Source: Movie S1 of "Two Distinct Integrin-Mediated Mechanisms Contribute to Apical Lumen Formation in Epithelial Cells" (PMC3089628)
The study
The authors deplete individual integrin subunits (receptors for the extracellular matrix) by shRNA in MDCK cells, a dog kidney epithelial line, grow the cells in 3D collagen I or basement membrane extract (BME, Matrigel) gels, and test what each integrin does in cell polarity, cell division orientation and formation of apical lumens.

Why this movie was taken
It is the control for a time-lapse assay set up to follow cell divisions in developing cysts; a companion movie shows integrin α3 knockdown cells. The control cells stably express mouse E-cadherin fused to GFP (shown in grey), which reports the cell-cell adhesion protein E-cadherin. They were embedded in BME gel and imaged by fluorescence microscopy (40x objective) at 37°C and 5% CO2, one frame every 20 min, from day 1 to day 6. Single panel. The printed clock appears to be hours:minutes and runs from 16:00 to 116:20. No scale bar is given.

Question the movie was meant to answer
How do control cells grow and organise in BME gel over several days, and how are their divisions oriented?

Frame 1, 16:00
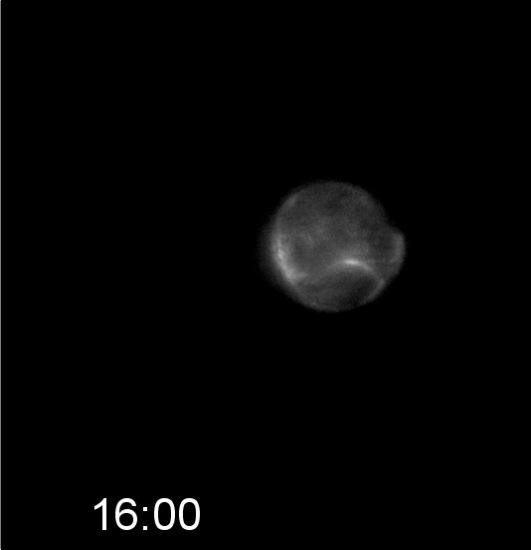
MDCK cells are kidney tubule epithelium, and one cell in basement membrane gel can found a hollow, single-layered sphere. Other work outlines how: integrins bind laminin in the gel and mark the outer surface as basal, E-cadherin holds neighbours together laterally, and apical proteins are delivered to a shared inner surface that opens as a lumen. Dividing cells normally lay their spindles in the plane of the wall, so both daughters stay in the layer and border the lumen. Integrin loss could disturb either the polarity cue or this spindle alignment, and this control sets the baseline for both.

At 16:00 the system is a small, rounded cluster, probably of two to four cells, already adherent but not visibly hollow. E-cadherin-GFP is concentrated along a curved contact that separates a smaller cell from the larger mass, and in a second band along one flank, while the gel-facing surface is mostly fainter. That suggests cadherin is being retained where cells touch, although overlapping membranes could also brighten the flank. A small bulge on the opposite side may be another cell or a protrusion. No cadherin-poor central cavity is evident, and since apical membrane is unlabelled, an early lumen could be missed.

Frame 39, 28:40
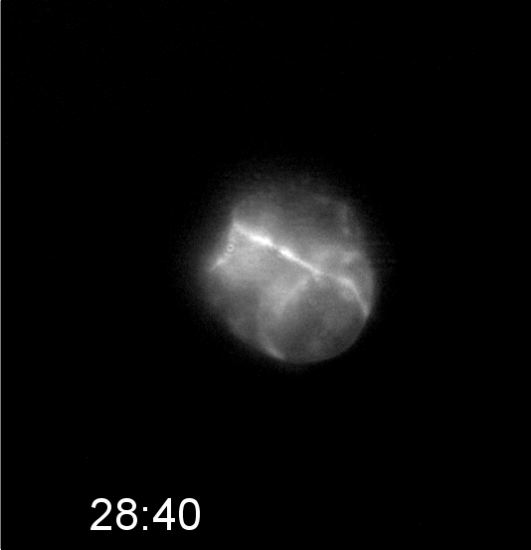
The cluster loosens, rearranges and then compacts into a ball about 30% wider, joined by stronger adhesions. From about 17:20 to 25:40 a rounded, cadherin-poor cell bulges from one side, fading toward the end. Some eight hours is far too long for mitotic rounding alone, as MDCK mitosis usually takes about an hour, so it is more likely a weakly attached cell, although different cells could occupy that position in turn. By 24:20 a bright, cup-shaped contact lies against it, and by 26:40 the outline is smooth. Cadherin engagement, coupled to actomyosin tension, may have drawn the cell in, but the bulge is dim and blurred and the cluster is rearranging, so it may only have left the plane.

Contacts change orientation from hour to hour, so cells are exchanging positions or the cluster is turning. By 28:40 E-cadherin marks a long, nearly straight contact across the cluster with fainter branches, consistent with a tensed, maturing junction. The larger profile and extra boundaries suggest division, but no spindle or cleavage axis can be read. No lumen is evident yet.

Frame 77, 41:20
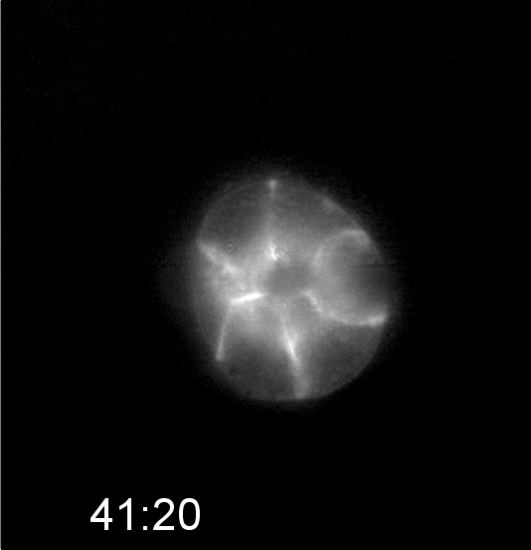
The cluster polarizes around a common centre, and a lumen is probably opening there. At 30:40 E-cadherin contacts still meet in the middle of the ball. From about 34:40 a thin gap appears between their inner ends, and from 37:40 they run inward from the periphery and stop short of a compact dim core, which at 41:20 is a distinct cadherin-poor space ringed by wedge-shaped cells. E-cadherin is now mostly lateral, with a faint gel-facing rim. In other MDCK work, apical vesicles deliver podocalyxin to such a site (PMC4822036), and fluid secretion then widens it. Here the apical surface is only inferred.

More radial contacts in a larger ball suggest division. Cells at 32:40 and 33:00 are nearly circular with cadherin all around them, as in mitotic rounding, but neither cleavage nor its axis is resolved. Contact positions keep changing, consistent with rotation or rearrangement. A dim side bulge is back from 30:40 to about 34:20, round and almost separate at 33:40, which favours a loosely held cell that passes in and out of the plane over one that was drawn in for good.

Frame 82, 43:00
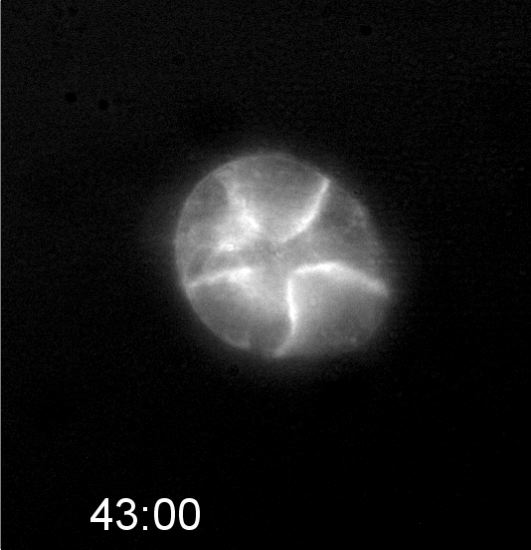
The cluster is remodelling quickly while staying cohesive, so its cells are joined by junctions that hold yet can change shape. At 41:20 and 41:40 one cell rounds up against its neighbours, its E-cadherin contacts bowed outward, which could be mitotic rounding. By 42:20 the cell in roughly that position is a narrow wedge, squeezed between two cells that bulge into it. Division could explain this, but no furrow or new partition is resolved, and the plane shows no clear gain in cells. Rolling of the ball through focus fits better, because the whole contact pattern is rearranged around 42:00; in other work MDCK cysts rotate in basement membrane gel through cell motility against the matrix.

The cadherin-poor core blurs at 42:00, then shrinks to a narrow gap where lateral contacts converge. The lumen inferred at 41:20 is thus either tiny and deformable or now off plane, and expansion is not established. Central polarity persists: cadherin remains strongest on lateral contacts. Overall brightening includes the background, so it need not mean more E-cadherin.

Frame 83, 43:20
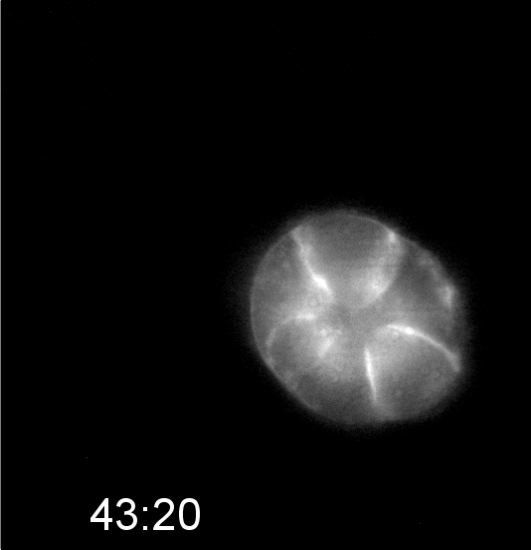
The cluster keeps its architecture over these 20 minutes: wedge-shaped cells still surround a common centre, and most of the E-cadherin contacts can be matched one to one. The whole ball is displaced with little turning or change in size, while background and focus change too, so stage repositioning or gel drift is likelier than migration. Any rolling was therefore slower here than the rearrangement around 42:00.

The clearest local change is at one wedge cell, whose two flanking contacts met at a corner near the centre and now end apart. Its inner end thus faces the core without strong cadherin, as expected if apical membrane is forming there, although a slight tilt or focal shift could also separate them. The core remains hazy, so lumen opening is still unproven. On the opposite side, a contact now arches around a rounded cell beside a short cadherin-rich patch. That might be a new partition, but diffuse signal was already there, and no division axis can be read.

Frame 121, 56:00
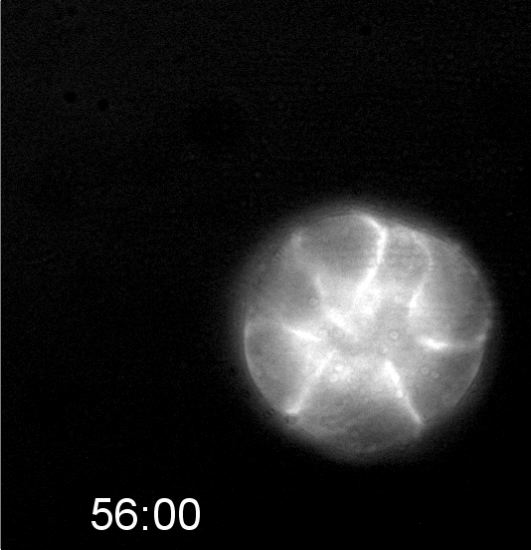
The cluster grows steadily while its cells keep one layer around a shared centre. Its diameter rises by about a seventh, and the plane goes from about five or six wedge-shaped cells to about seven, separated by radial E-cadherin contacts. Growth and division probably both contribute, although rolling can change which cells lie in the plane. The contact pattern turns by something like 15–20° an hour in the plane and is partly replaced as it turns, so the ball is rolling and its cells may also be exchanging places.

At 50:20 one large cell is nearly circular, and at 53:40–54:00 two are, with cadherin contacts bowed around them and their outer sides at the cyst edge. Mitotic rounding is the best reading, since cortical tension rounds a dividing cell while adhesions hold it in the wall, but oblique sections could look similar. By 56:00 radial wedges are back. No cell lies stacked inside the layer, which fits daughters staying in the wall, yet no cleavage axis was captured.

Most contacts end short of the core, preserving central polarity. At 54:40–55:40 a thin cadherin-poor slit separates facing cells, as expected if apical surfaces are parting, but by 56:00 the core is hazy and crossed by a short cadherin band, so a lasting lumen remains unproven.

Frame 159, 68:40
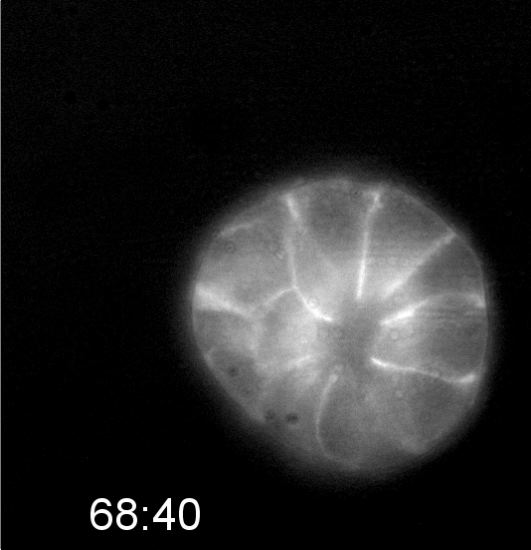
The cyst grows by about a fifth in diameter, and one of its cells is now seen dividing within the wall. A broad cell at 63:40 is two side-by-side lobes at 64:00, with a cadherin-bright cleft between them at the gel-facing edge and no boundary yet toward the core. By 64:20 a complete contact runs from the edge to the central slit, which it meets almost at a right angle, so both daughters keep an apical and a basal face. In other MDCK cysts, too, the furrow is radial and ingresses asymmetrically, leaving the midbody at the apical side (PMC5117205). A circular cell at 66:40 is likewise replaced at 67:00 by cells split by a radial contact.

The plane goes from about seven to nine or ten cells, although rolling still rebuilds the contact pattern. From about 62:20 a dim, cadherin-poor slit persists at the centre, and by 68:40 several radial contacts stop at its edge. That fits apical surfaces separating around a small fluid-filled space, although no apical marker proves it.

On one flank an outer cell, circular at 66:40, is divided from a core-side neighbour by a transverse contact from 67:00 on. That neighbour seems to be there already at 66:40, so no division is seen to stack them, and an oblique cut through a curved wall could look the same.

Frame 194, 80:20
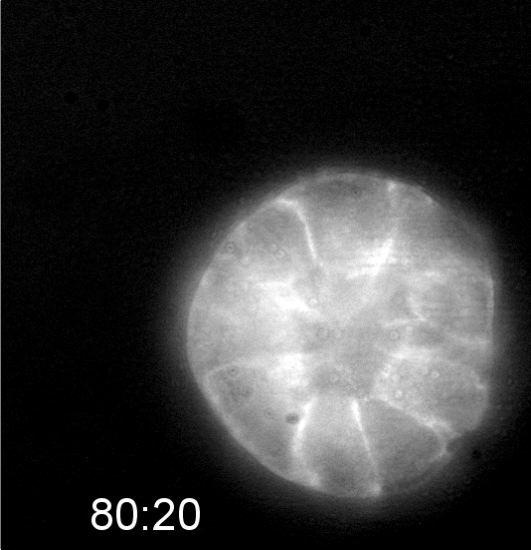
The cyst keeps dividing within its wall and probably opens its lumen further, while its diameter rises by about a tenth. By 74:40 about ten or more slim wedge cells ring a broader cadherin-poor core, and their lateral E-cadherin contacts stop cleanly at its edge. This strengthens the case for a lumen: apical surfaces have probably parted as ion transport draws in fluid. At 80:20 the inner contact ends remain well separated, but out-of-focus cells blur the space, so steady expansion is unproven.

Two wall cells are almost perfectly circular at 79:00. At 79:20 one of them is a pair of lobes meeting at a cadherin-bright spot, their axis tilted about 25° from the plane of the wall, and by 79:40 a bent contact runs between them from the edge toward the core. That fits a nearly planar division whose daughters stay in the layer. The other circle also gives way to smaller profiles, but its axis cannot be read. A circular cell at 69:40 is replaced by 70:20 by wedges with a radial contact between them, again as in planar division.

From 72:40 to 76:20 a rounded outer cell sits between the edge and a core-facing neighbour, but by 78:20 a straight radial contact runs there. The stacking suspected at 68:40 therefore looks transient, or was an oblique section that rolling has since removed.

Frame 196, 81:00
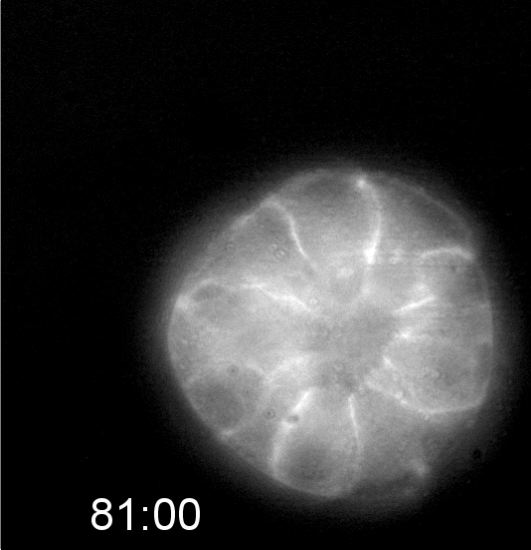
The cyst keeps its central polarity while its wall cells change shape within 40 minutes. Several lateral E-cadherin contacts can be matched throughout, still ending around the same dim core. That persistence strengthens the case for a real lumen, but the core does not clearly widen.

One wall cell, a wedge at 80:20, looks nearly circular by 81:00, pressed against the cyst edge with cadherin-bearing material between it and the core. It could be rounding for mitosis, or its apical end may have left the plane, so this need not mean stacking. Other cells bow their contacts outward and the cyst edge becomes slightly lobed, probably because cortical tension and crowding push against junctions that hold.

Across the cyst, the short contacts noted at 80:20 resolve at 80:40 into a boundary running from the core to the edge, but its outer part is lost by 81:00. They therefore do not establish a new daughter partition, and no division axis is readable. The brief overall dimming includes the background halo, so it need not mean cadherin loss.

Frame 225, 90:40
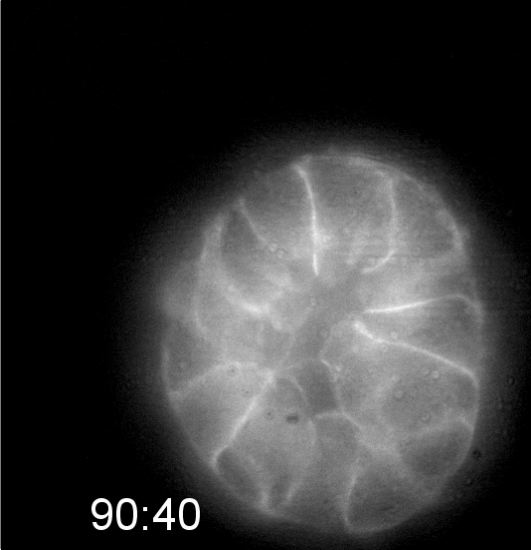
The cyst divides within its wall, and cleavage is caught repeatedly. A broad wall cell at 82:40 is a circle at 83:00 and two rounded daughters at 83:20, side by side along the edge; their contact is cadherin-rich in its core-side half, while a cleft between them still opens to the gel. By 83:40 the contact runs from core to edge. This again matches the asymmetric, radial furrow described in other MDCK cysts (PMC5117205). The same sequence follows at 84:00–84:20 and 86:20–86:40. Each new contact lies within about 10° of radial, so these divisions are planar and both daughters keep an apical face and a gel-facing side. The circular stage shows in only one or two frames, so the final rounding and cleavage are quick. Other circular cells, at 84:40, 87:20 and 89:00, also change shape by the next frame, but their axes cannot be read.

Rolling is slowing: the wall pattern turns by only about 3° an hour in the plane, less than half the rate of the previous half day. The diameter rises by about a tenth, and from about 85:00 to 90:00 the core holds near a fifth of it. At 90:40 the core looks like a narrow, branched cleft and the outline is longer in one direction, but one flank is blurred from 90:20, so a tilt or focal shift is as likely as real deformation. Extra contours inside that flank could be stacked cells or oblique sections.

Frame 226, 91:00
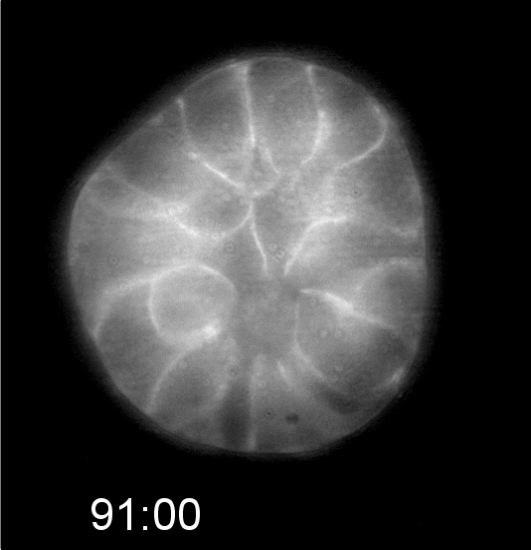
The cyst is probably being sampled at a different depth here rather than remodelled within 20 minutes. The whole ball is displaced and its outline sharpens, so a stage and focus adjustment is likelier than migration, and the roughly tenth gain in width need not be growth. Two or three lateral E-cadherin contacts on one flank can still be matched, ending at the gel-facing edge, so those junctions persist. Most other contacts cannot be followed, and rolling may contribute.

This section shows a compact, cadherin-poor core broader than the cleft at 90:40. Rapid inflation is possible, but that cleft and the cyst's apparent elongation may have partly reflected the earlier section, so they are weak evidence for lumen deformation.

One nearly circular cell borders the core, cadherin around most of it, separated from the gel by other cell profiles. It could be rounding for mitosis at the apical side. That profile and smaller core-side ones could also be stacked cells or oblique cuts. No division axis is readable.

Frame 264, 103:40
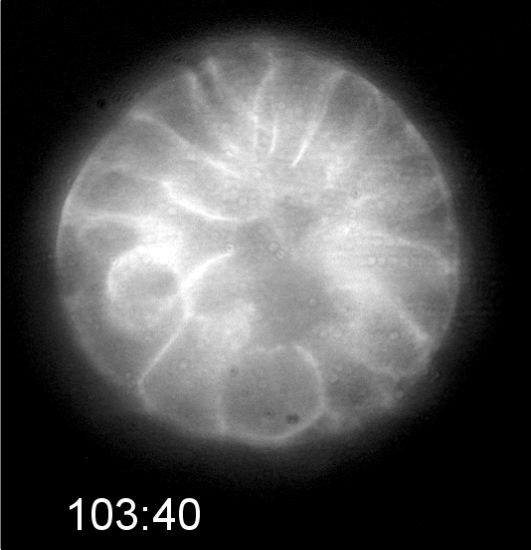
The cyst keeps dividing, mostly within its wall, while its rolling has nearly stopped: the contact pattern turns by only one or two degrees an hour, and the V of E-cadherin beside the core at 91:00 is still in place at 103:20. A broad wedge at 98:40 becomes, at 99:00, two round daughters side by side along the cyst edge with a notch between them open to the gel, and by 99:20 a radial contact separates them. A circular cell at 102:00 is likewise a pair at 102:20, split by a cadherin-rich contact about 10° off radial. Both fit planar division.

One division is oblique. A rounded cell at 95:20 gives way at 95:40 to two profiles joined at a cadherin-bright spot, and by 96:00 the contact between them lies about 40° off radial. One daughter touches the edge; the other lies further in, with another profile outside it. Rounded profiles occupy that inner position up to 103:40, beside a core-side profile already there at 91:00. Local stacking therefore probably lasts on this flank and misoriented division may feed it, though an oblique cut could exaggerate it.

The diameter rises by just under a tenth and the cyst becomes rounder. From 97:20 the core is a broader cadherin-poor space, a little over a fifth of the cyst's width. The compartment inside the V is almost as dim, so it may be a side pocket of the lumen. At 103:40 a rounded cell spans from edge to core, as expected for mitosis within the wall.

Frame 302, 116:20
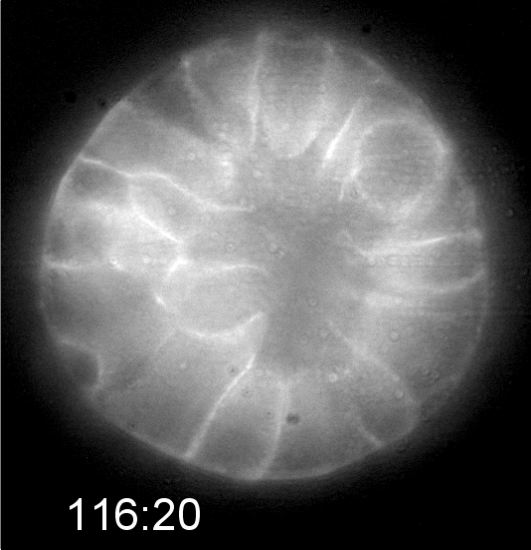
The cyst settles into a stable epithelial wall around a probable lumen, still growing by about a tenth in diameter. Rolling stays negligible, and from about 110:00 many lateral E-cadherin contacts can be matched for six hours. Those contacts keep ending around a core that widens from about a fifth to over a quarter of the cyst's width, so an enlarging lumen is now the best reading, though no apical marker confirms it. Between 104:00 and 107:00 the V-shaped contacts beside the core fade and the dim space extends into their place, as if a side pocket had joined the main lumen, although the dividing cells may simply have left the plane.

Division continues in the wall. The cell that was round at 103:40 is split at 104:00 by a straight radial contact, which spans edge to core by 104:20: a planar division. Another wall cell is a wedge at 107:20, a circle at 107:40 and a pair at 108:00, separated by a cadherin-rich band roughly 25° off radial; by 110:00 roughly radial contacts divide that region, so both daughters appear to stay in the wall. By 116:20 another wall cell is circular, probably entering mitosis.

The opposite flank still has core-side profiles with others behind them, so local stacking or an oblique cut remains possible.

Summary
A few kidney epithelial cells build a polarized cyst by keeping strong E-cadherin adhesions between neighbours while weakening them where cells face a shared centre, and by dividing mostly in the plane of the wall. At 16:00 the system is a small adherent cluster. It loosens, then compacts by 28:40, and from about 35:00 its contacts run radially and stop short of a dim core. From 43:00 to 80:20 the cyst gains wedge cells in the plane, from about five or six to ten or more, while it rolls and its contact pattern is repeatedly rebuilt. Cells round up within the wall and are seen to cleave from 64:00 on. The core is a small spot at 37:40–41:40, then mostly lost apart from a slit at 54:40–55:40, persistent from 62:20, broader by 74:40, and widest at 116:20, over a quarter of the cyst's width. It is probably a fluid-filled lumen, though apical membrane is unlabelled. Rolling slows from about 80:00 and has nearly stopped by 92:00. Diameter grows about three-and-a-half-fold overall at a nearly constant rate, probably through division, cell growth and late lumen widening.

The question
The movie largely answers the question. Control cells form a mostly single-layered, radially polarized wall around a probable lumen (43:00, 68:40, 116:20), although one flank may be stacked. Their divisions are mainly planar. In eleven cases a rounded or broad wall cell is replaced within 20–40 minutes by two daughters whose axis or new contact can be read (64:00, 67:00, 79:20, 83:20, 84:20, 86:40, 95:40, 99:00, 102:20, 104:00, 108:00). Seven new contacts lie within about 12° of radial, three divisions are tilted by about 25°, and one, at 95:40, by about 40°. Random axes in the plane would rarely give this bias. At 64:00, 83:20 and 99:00 the cleft is open toward the gel, and at 64:00 the core side is not yet partitioned, as in the asymmetric furrow known from other MDCK cysts (PMC5117205). The limits are one blurred plane, no spindle or DNA label, and other rounded cells whose axes could not be read, so divisions out of the plane are missed and the true frequency is not measured. In the companion α3 knockdown cyst, cells fill the section without this radial order, but that too is a single cyst.

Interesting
1. The cyst stops rolling before its core widens most. The wall pattern turns by roughly 10–20° an hour until about 70:00, about 3° by 81:00–90:40, and one or two degrees afterwards. Wall maturation, stronger matrix anchorage or sheer size could halt it. I am fairly sure of the slowing, not of its cause. Nuclear tracking in 3D, with blocked motility or laminin binding, would test it.

2. Radial polarity precedes a lasting lumen by a day or more. A small core appears by 37:40, is mostly lost between about 47:00 and 62:00, and then persists. Fluid secretion or wall tension, rather than polarity, may limit opening, but focal shifts and rolling could mimic this. Podocalyxin labelling, confocal volumes, and forskolin or ouabain would help.

3. Even this control divides obliquely now and then. The tilted pair at 107:40–110:00 ends up in the wall, while the inner daughter of 95:40 seems to remain stacked on a flank with core-side cells. Reintegration of misplaced daughters is known mainly from fly epithelia and intestinal organoids (PMC8959941), and a failure of it could explain the stack. Confidence is low, since oblique sections look similar. Lineage tracing with histone and membrane markers by light-sheet imaging, with an integrin-depleted comparison, would decide.

